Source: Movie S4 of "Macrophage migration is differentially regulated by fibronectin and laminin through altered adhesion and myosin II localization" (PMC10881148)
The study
The authors plate mouse bone marrow-derived macrophages on glass coated with different extracellular matrix proteins, mainly fibronectin and laminin 111, film their random migration, and test what integrins, myosin II and ROCK contribute to cell shape and movement.

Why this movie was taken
It is part of the tests with contractility inhibitors. Functionally wild-type macrophages migrate on 10 µg/ml fibronectin (left) or 10 µg/ml laminin (right). Both panels contain 20 µM Y-27632 (ROCK inhibitor) plus 15 µM blebbistatin (nonmuscle myosin II inhibitor), added at least 1 h before the experiment and kept throughout. No untreated control is shown in this file. The images are greyscale relief contrast (transmitted light), 20x objective, with no fluorescent marker displayed. The methods give one image every 10 min, typically for at least 16 h; this file has 77 frames and no printed clock. Scale bar 50 µm in each panel.

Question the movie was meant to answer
How do macrophages on each matrix look and move when ROCK and myosin II are both inhibited, and do the two panels differ?

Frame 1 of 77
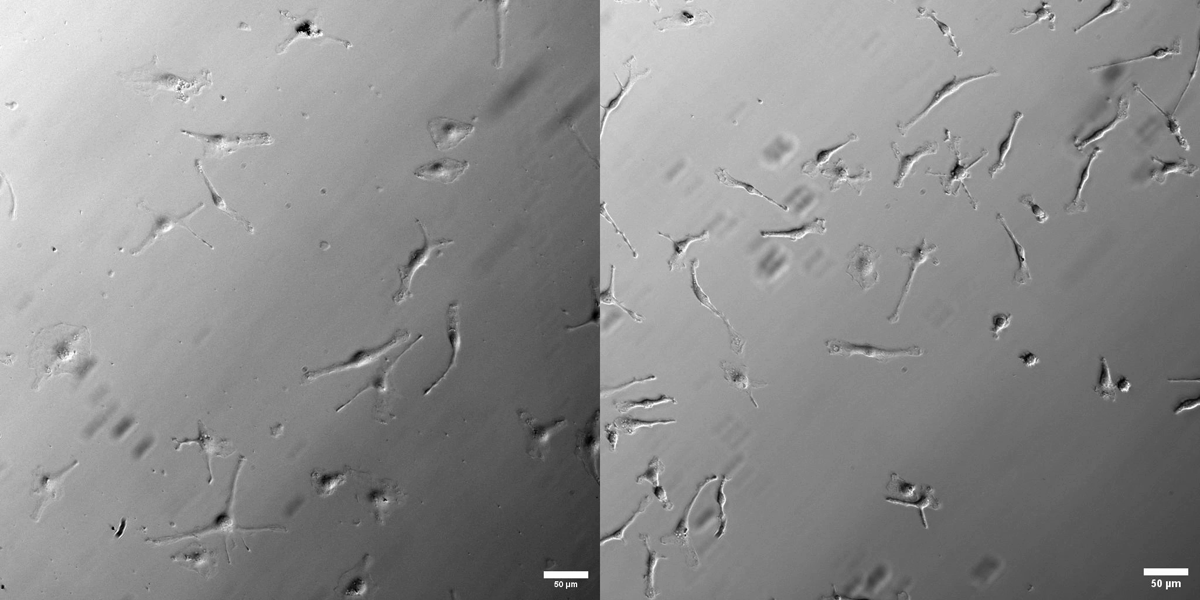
Bone marrow-derived macrophages crawl by pushing out Arp2/3-built actin lamellae and gripping the matrix through integrins. Normally ROCK keeps myosin II light chains phosphorylated, partly by restraining their phosphatase, and myosin II then tensions the cortex, matures adhesions and pulls in the rear. Fibronectin and laminin 111 engage different integrin sets, so adhesion, and perhaps the need for contractility, could differ between the panels. Y-27632 plus blebbistatin blocks this pathway at the kinase and at the motor, leaving protrusion to act largely without myosin II pulling.

The cells have already had at least an hour in the drugs, and on both matrices many look like cells that extend well but retract poorly. Cell bodies sit between long, thin arms, some 50 µm or more, and several arms end in small ruffled lamellae, so actin-driven protrusion probably persists. On fibronectin, branched cells lie among broad, flat ones with thin lamellae; on laminin more cells are slender and bipolar, with a few compact, rounded ones that may be poorly attached. The laminin field is also more crowded, which could affect shape. Without an untreated control, the drugs' part in these shapes is inferred, and one frame cannot show whether the arms are growing fronts or stuck tails.

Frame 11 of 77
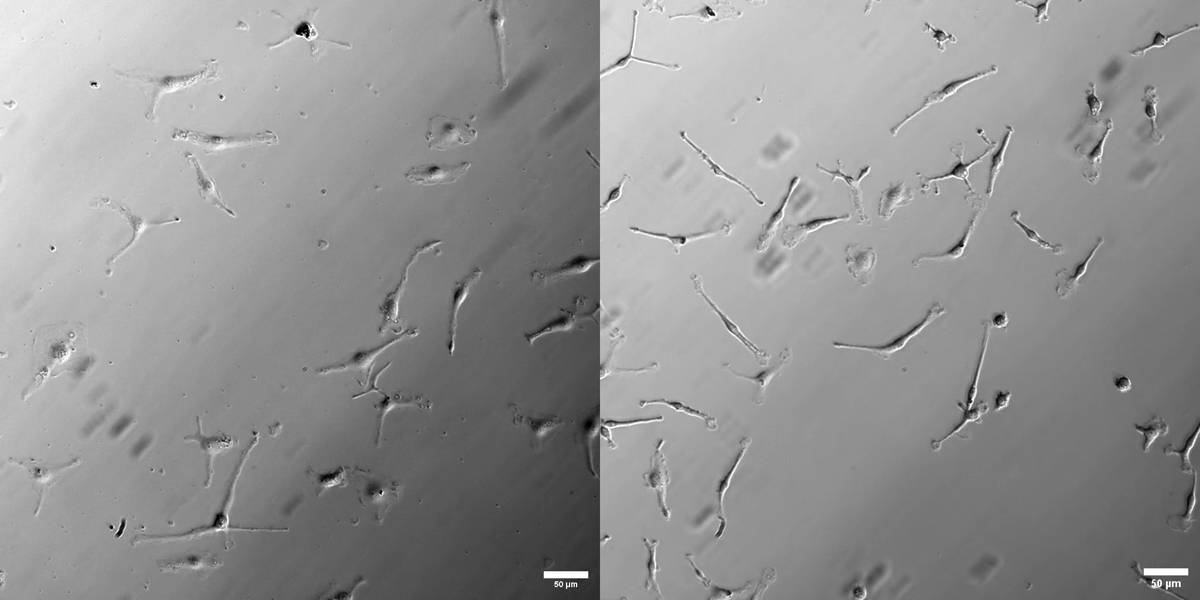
Over this interval, about 90 min, the laminin cells cover ground while most fibronectin cells change shape around nearly stationary bodies, so protrusion continues on both matrices but becomes displacement mainly on laminin. One bipolar laminin cell, led by a ruffled lamella, carries its body roughly 80 µm in the first 40 min. Another keeps its body nearly still as its front and tail stretch apart, then withdraws some 70 µm of tail within one 10-min interval. Rear release is therefore possible under both inhibitors, probably because adhesions let go and membrane and cortical tension recoil; residual myosin activity is not excluded. Some laminin cells, including one long curved cell and a flat one, barely move.

On fibronectin, the large three-armed cell lengthens an arm without moving its body, suggesting firmer anchorage or competing fronts. Some neighbours do shift a few tens of micrometres. Two compact laminin cells stay in place, so my suggestion of poor attachment looks doubtful; poor spreading fits better.

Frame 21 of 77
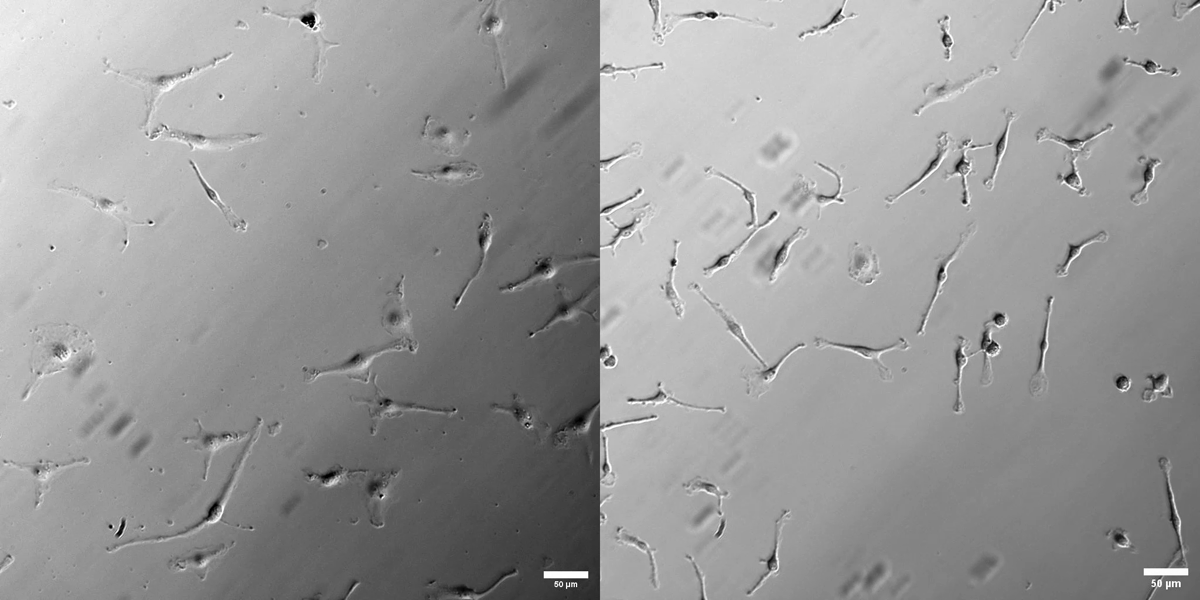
The laminin cells keep cycling between stretching and shortening, so polarity and rear release still work with ROCK and myosin II inhibited. One laminin cell shortens to about 60 µm and turns, then stretches to about 95 µm within 20 min, with lamellae at both ends. Its lower front then dominates, and the body ends up roughly 100 µm from its start. Probably, actin protrusion at competing ends sets direction, and whichever end adheres less firmly lets go.

Compactness is partly reversible on laminin: one ruffled crawler rounds up beside a stationary round cell and spreads again, while a compact neighbour becomes a spindle and re-rounds. Two others stay put, one merely extending small protrusions, so "poor spreading" is not a fixed state for all.

On fibronectin, the three-armed cell slowly withdraws about 40 µm of one arm over the interval and becomes nearly bipolar without its body travelling. Broad, flat cells also stay anchored. Yet one slender cell moves about 60 µm, so fibronectin reduces net movement here without preventing it.

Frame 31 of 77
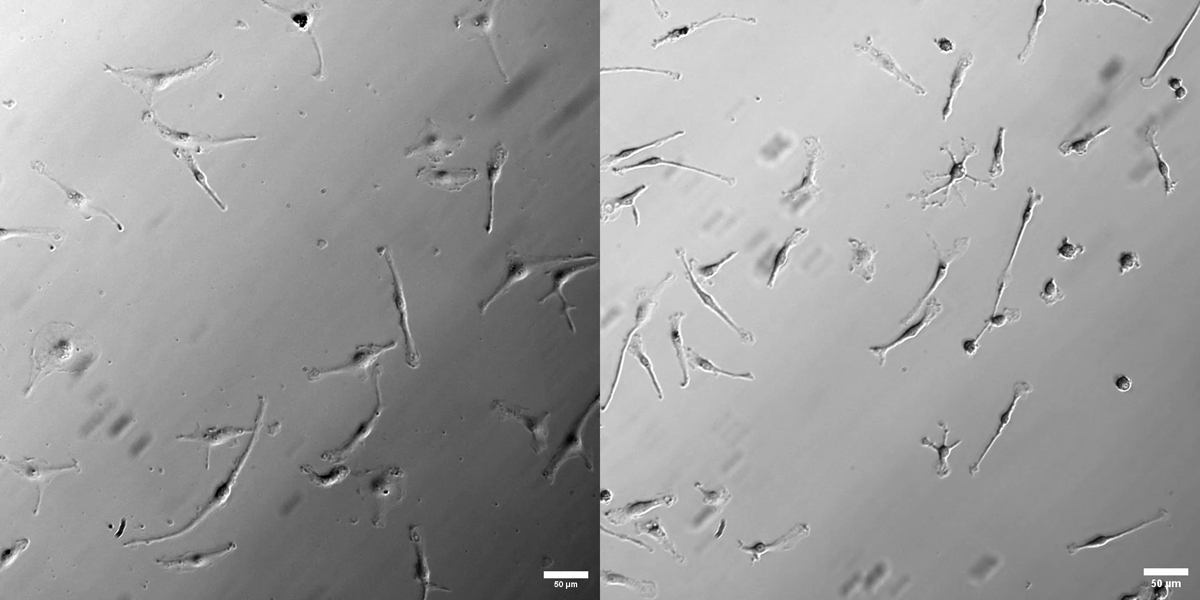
On laminin, one cell appears to divide, so the cell cycle and some furrowing persist under both inhibitors. A cell with two arms withdraws them, becomes a smooth sphere for 20 min and is next seen as two adjoining bodies that stay side by side. It cleaves while barely spread, so traction from crawling daughters is an unlikely driver; residual myosin II activity is more probable.

Most laminin cells keep converting shape change into travel by extending a front and releasing the rear. The ruffled cell beside the stationary round one becomes a spindle of about 95 µm, moves roughly 130 µm, then pulls in its tail and compacts; a nearby 125 µm spindle compacts within about 30 min. Two cells that were separate before they collided now pull apart, a thin strand stretching between their bodies until these lie some 160 µm apart. Contacting macrophages can draw out a membrane tether as they part, though an undetached tail would look similar.

One laminin cell stays put and sprouts seven or so lamella-tipped arms, so branching is not specific to fibronectin. On fibronectin, the three-armed and broad cells remain anchored, yet the slender, polarized cell advances about 80 µm further.

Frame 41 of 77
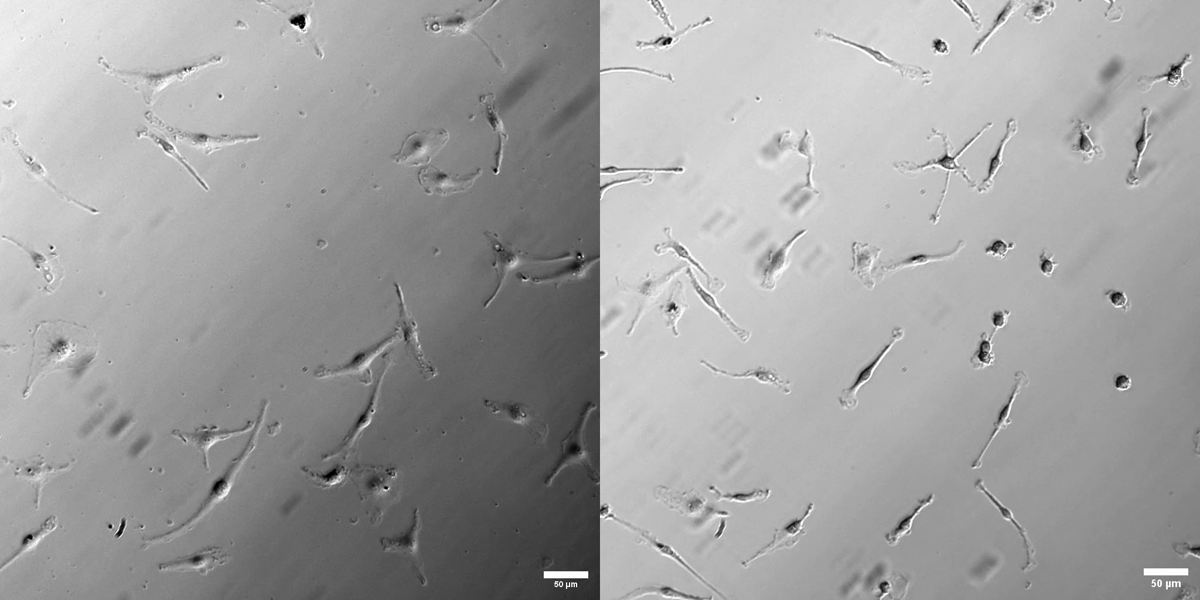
The laminin cells show that branching and stretching can resolve into travel, and that either end of a cell can be the one to let go. A five-armed cell prunes to a bipolar spindle, rounds up, then elongates again with its body about 80 µm away, so a dominant front probably emerges when rival arms lose adhesion. The many-armed cell has reached only a halfway stage: seven or so arms reduce to about four or five, some longer, while its body stays put.

The stretched, strand-linked pair comes back together. The far cell releases its outer end and its body returns about 120 µm within roughly 40 min, while its compact partner moves little; the two then lie side by side as a doublet, so the link outlasts the stretching. A strand under tension could pull the cell back, but it also has a lamella facing its partner, so active crawling may contribute.

On fibronectin, the broad and branched cells keep remodelling arms and lamellae around nearly fixed bodies. One slender cell near the three-armed one shifts only about 30 µm, whereas the most mobile slender cell adds nearly 60 µm.

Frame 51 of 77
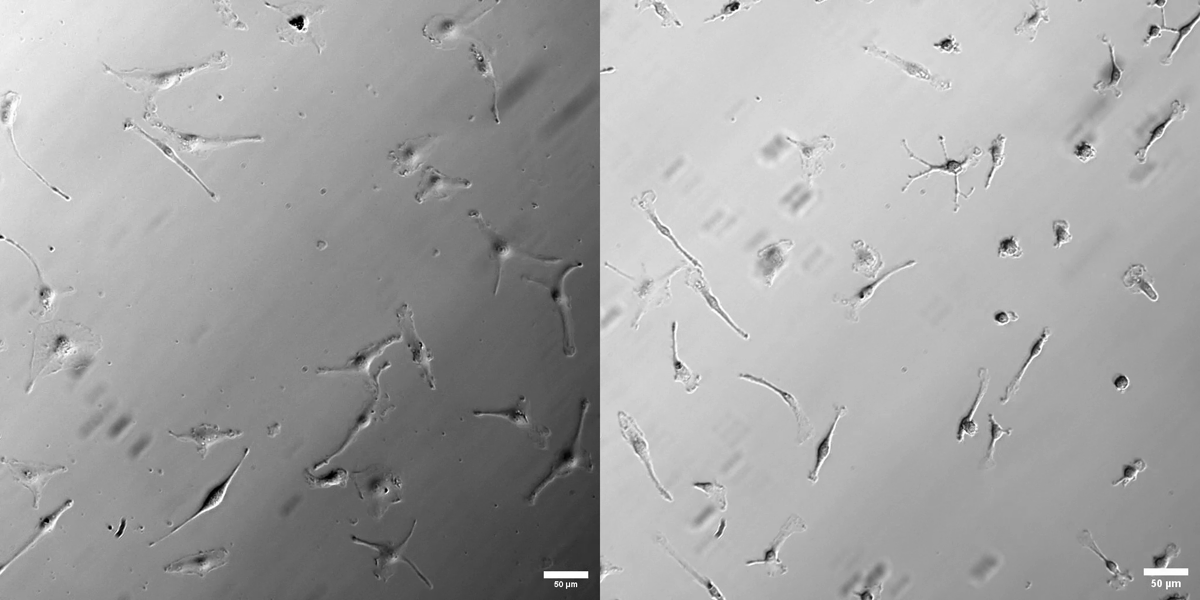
The laminin cells still repolarize and change places under both inhibitors. Two spindles nearly meet end to end at about 30 min; the upper one then withdraws its leading arm, compacts, and re-extends the other way, its body returning about 110 µm. This resembles contact inhibition of locomotion, but spontaneous reversal is possible. The lower spindle later becomes compact and three-pointed, some 90 µm from where it started.

Some round laminin cells are in a reversible state: one spreads into lamella-tipped arms within 20 min, becomes a spindle, shortens, then pushes out a broad lamella, all with little net travel. A neighbour remains round throughout. The many-armed cell again carries about six thin arms around a fixed body, so its "halfway stage" was only fluctuation.

On fibronectin, the former three-armed cell, now a very long spindle, holds its span until late, then shortens at both ends, from about 225 to 155 µm. Its arms thin to threads while its fixed body thickens. This looks like a whole cell drawing in, as before mitotic rounding, rather than the rear release of a crawling cell. The most mobile slender cell nevertheless moves about 75 µm, trailing a thin tail.

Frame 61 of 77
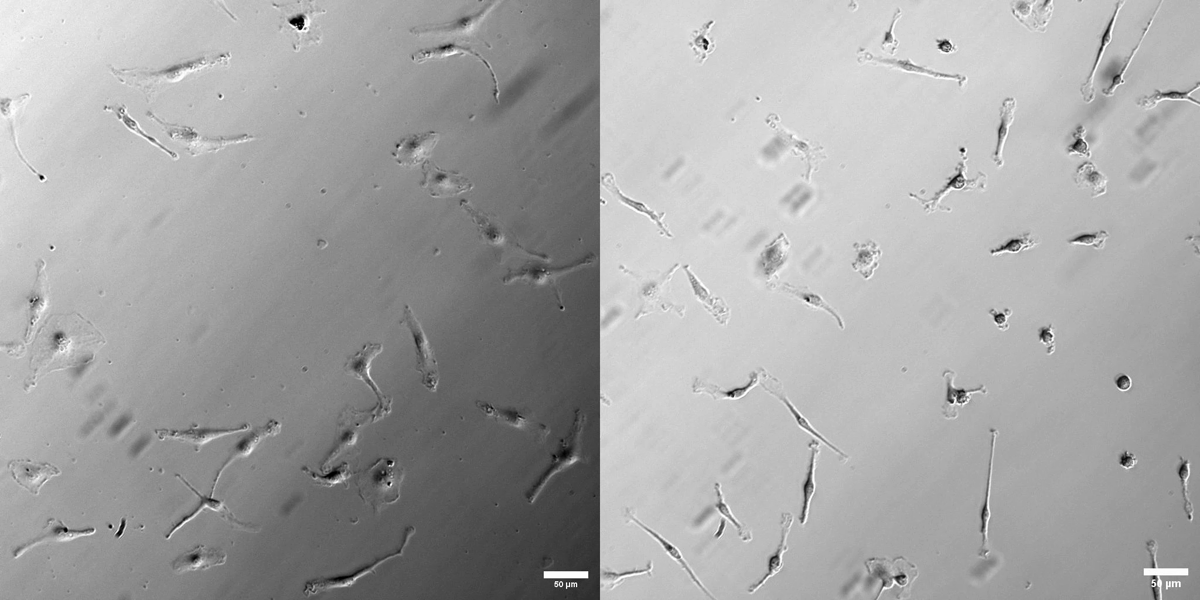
On fibronectin, the former three-armed cell divides, so cell-cycle progression continues under both inhibitors. Its body rounds up, tethered by thin retraction fibres, within about 10 min of the start and is cleaved into a two-lobed doublet by 30 min; only then do the daughters spread and crawl to about 70 µm apart, one trailing a thin process that still reaches the other. Furrow ingression normally depends on myosin II. Cleavage precedes visible spreading of the daughters, so residual myosin activity probably contributes; crawling may then separate them. Myosin-null Dictyostelium can furrow without the motor when adherent (PMC3343096), so this is not proof.

On laminin, the strand-linked pair that came together earlier stretches again to about 90 µm between bodies, then closes up within about 20 min and spreads as one compact unit. Because its members were separate cells before they met, this is a tether or adhesion made on contact rather than an unfinished division. Nearby, a spindle advances about 95 µm, touches a compact cell, then returns about 75 µm and compacts, strengthening the contact-inhibition reading without proving it. The many-armed cell trades thin arms for ruffled lamellae. Most other fibronectin bodies stay nearly fixed.

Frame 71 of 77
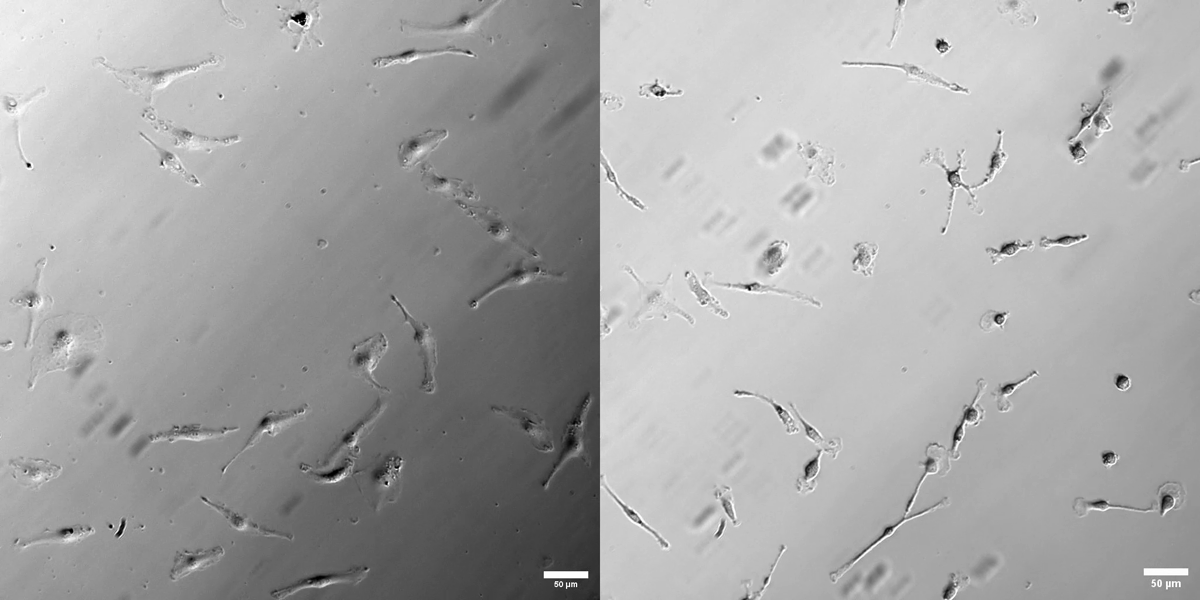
The laminin cells still build persistent fronts, and the clearest is a fan-shaped lamella that carries one cell about 130 µm away from its close neighbour, trailing a thin tail. This fits protrusion-driven traction, probably through Arp2/3 actin, with slow tail release. Its neighbour stretches into a spindle over 150 µm long. A second laminin cell travels roughly 100 µm, also leaving a long tail.

The contact-inhibition reading needs limiting: one spindle pulls back after touching another, but later three cells meet and two lie side by side, and elsewhere long cells shorten into a cluster. After contact, the lower of the three compacts with a lamella on its far side, so contact may repolarize some cells without dispersing them.

The contact-formed laminin pair shows two adjoining bodies again and begins to elongate. The many-armed cell stays anchored.

On fibronectin, the daughters of the division part: by about 70 min the thin process of one no longer reaches the other, and their bodies lie nearly 120 µm apart. The multi-armed daughter becomes bipolar, so it can prune rival arms soon after division. One slender cell shifts about 50 µm, while most bodies barely move.

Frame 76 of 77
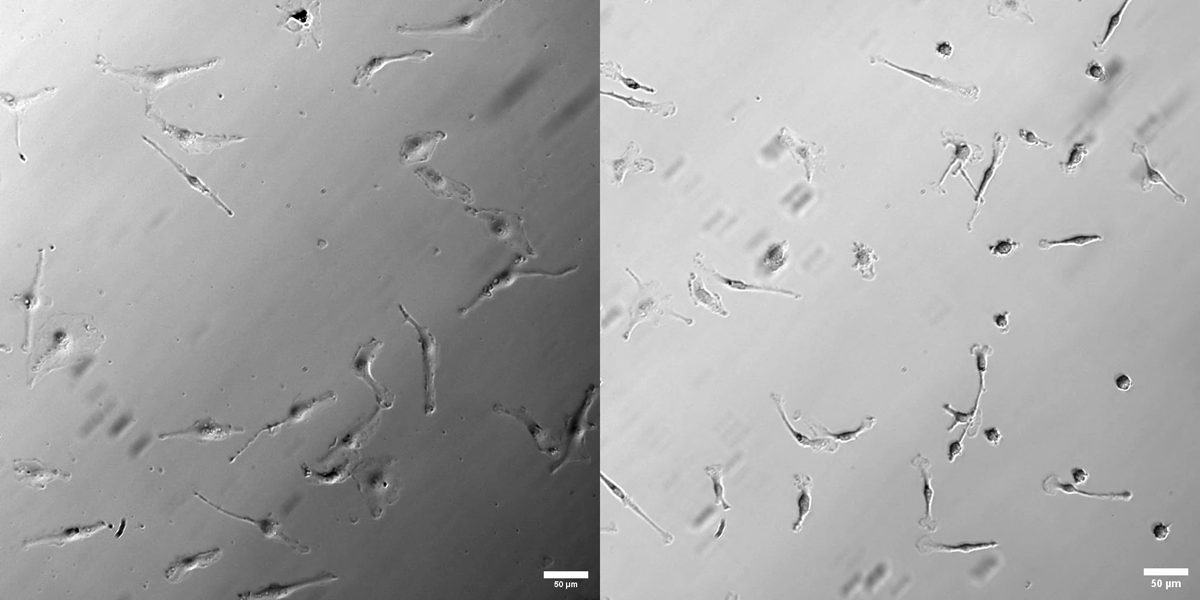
The laminin cells still disassemble and rebuild polarity within tens of minutes. The spindle over 150 µm long collapses to a compact cell within about 20 min, then sends lamellae from opposite sides and becomes bipolar along a new axis. Another spindle, about 100 µm long, compacts within one interval, so fast release persists, probably through adhesion failure and elastic recoil.

The contact-formed laminin pair pulls about 100 µm apart again, a lamella leading the upper cell, with a thin strand still between the bodies. A link that survives repeated stretching is firm, but relief contrast cannot show whether it is a continuous membrane tube, an adhesion or an overlapping tail. A three-cell cluster disperses, consistent with contact repolarization, though other cells still touch.

On fibronectin, one slender cell stretches from roughly 90 to 130 µm and its body shifts about 40 µm, while most neighbours remodel in place. Matrix-dependent anchorage fits this lasting contrast; within this file alone, the inhibitors' contribution remains unresolved.

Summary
The macrophages keep protruding and changing shape for about 11.7 h with ROCK and myosin II inhibited (71 distinct images; six are shown twice, so brief freezes are not cell pauses). Lamellae extend from the ends of cells, probably through Arp2/3-built actin, and a cell travels when one front dominates and the opposite end lets go. Rivalry among fronts leaves cells branched and stationary.

On laminin, a bipolar cell carries its body about 80 µm within the first 40 min, and another withdraws about 70 µm of tail in 10 min. Late in the film (about 370–700 min), spindles stretch, compact, reverse and re-extend, so rear release persists, probably through adhesion failure and elastic recoil or residual myosin activity. Some laminin cells stay put, including a many-armed cell and a round one.

On fibronectin, many cells remodel arms and lamellae around nearly fixed bodies. One slender cell is an exception: it moves roughly 40–80 µm per 90–100 min and ends some 300 µm from its start. One cell on each matrix divides, at about 200–240 min on laminin and 460–500 min on fibronectin.

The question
On both matrices the cells remain protrusive, elongated or branched. Laminin cells are more often slender or compact and are more mobile; fibronectin cells are more often broad and anchored. Outlines overlap less with themselves after 90 min on laminin (about 0.40) than on fibronectin (0.54). The paper's untreated movie on the same coatings shows the same ordering (0.24 and 0.39), so the inhibitors did not create the matrix difference. Untreated laminin cells are much rounder, whereas fibronectin outlines resemble those here, so the inhibitors probably elongate cells mainly on laminin. Overlap also falls less here, suggesting slower net movement. Blebbistatin alone on laminin leaves many cells compact, which hints that ROCK inhibition matters for the elongation; in human monocytes Y-27632 likewise lengthens trailing ends (PMC4848558). These are single fields, and overlap depends on cell shape and fixed out-of-focus patches, so speeds are not established.

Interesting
First, laminin cells become more compact with time (frames 1–25 against 51–77). Untreated laminin cells do the same, so declining health from the drugs is not needed to explain it; weakening adhesion or matrix change is a guess. Adhesion imaging would test it.

Second, both divisions cleave a rounded cell within about 20 min (frames 24–26 on laminin, 52–54 on fibronectin), before the daughters crawl. Residual myosin II activity is my best guess, with moderate confidence. Imaging myosin light-chain phosphorylation and the furrow in treated cells would test it.

Third, two laminin cells that start separate collide, then repeatedly stretch apart and rejoin along a strand (frames 20–76). I am fairly sure this link forms by contact; a membrane tether, adhesion or fusion remain possible. Membrane and cytoplasmic dyes in mixed cells would tell.

Fourth, some laminin cells reverse or compact after touching (frames 51–71), although others stay together. Spontaneous reversals are common, so confidence is low; reversal rates with and without contact would test it.

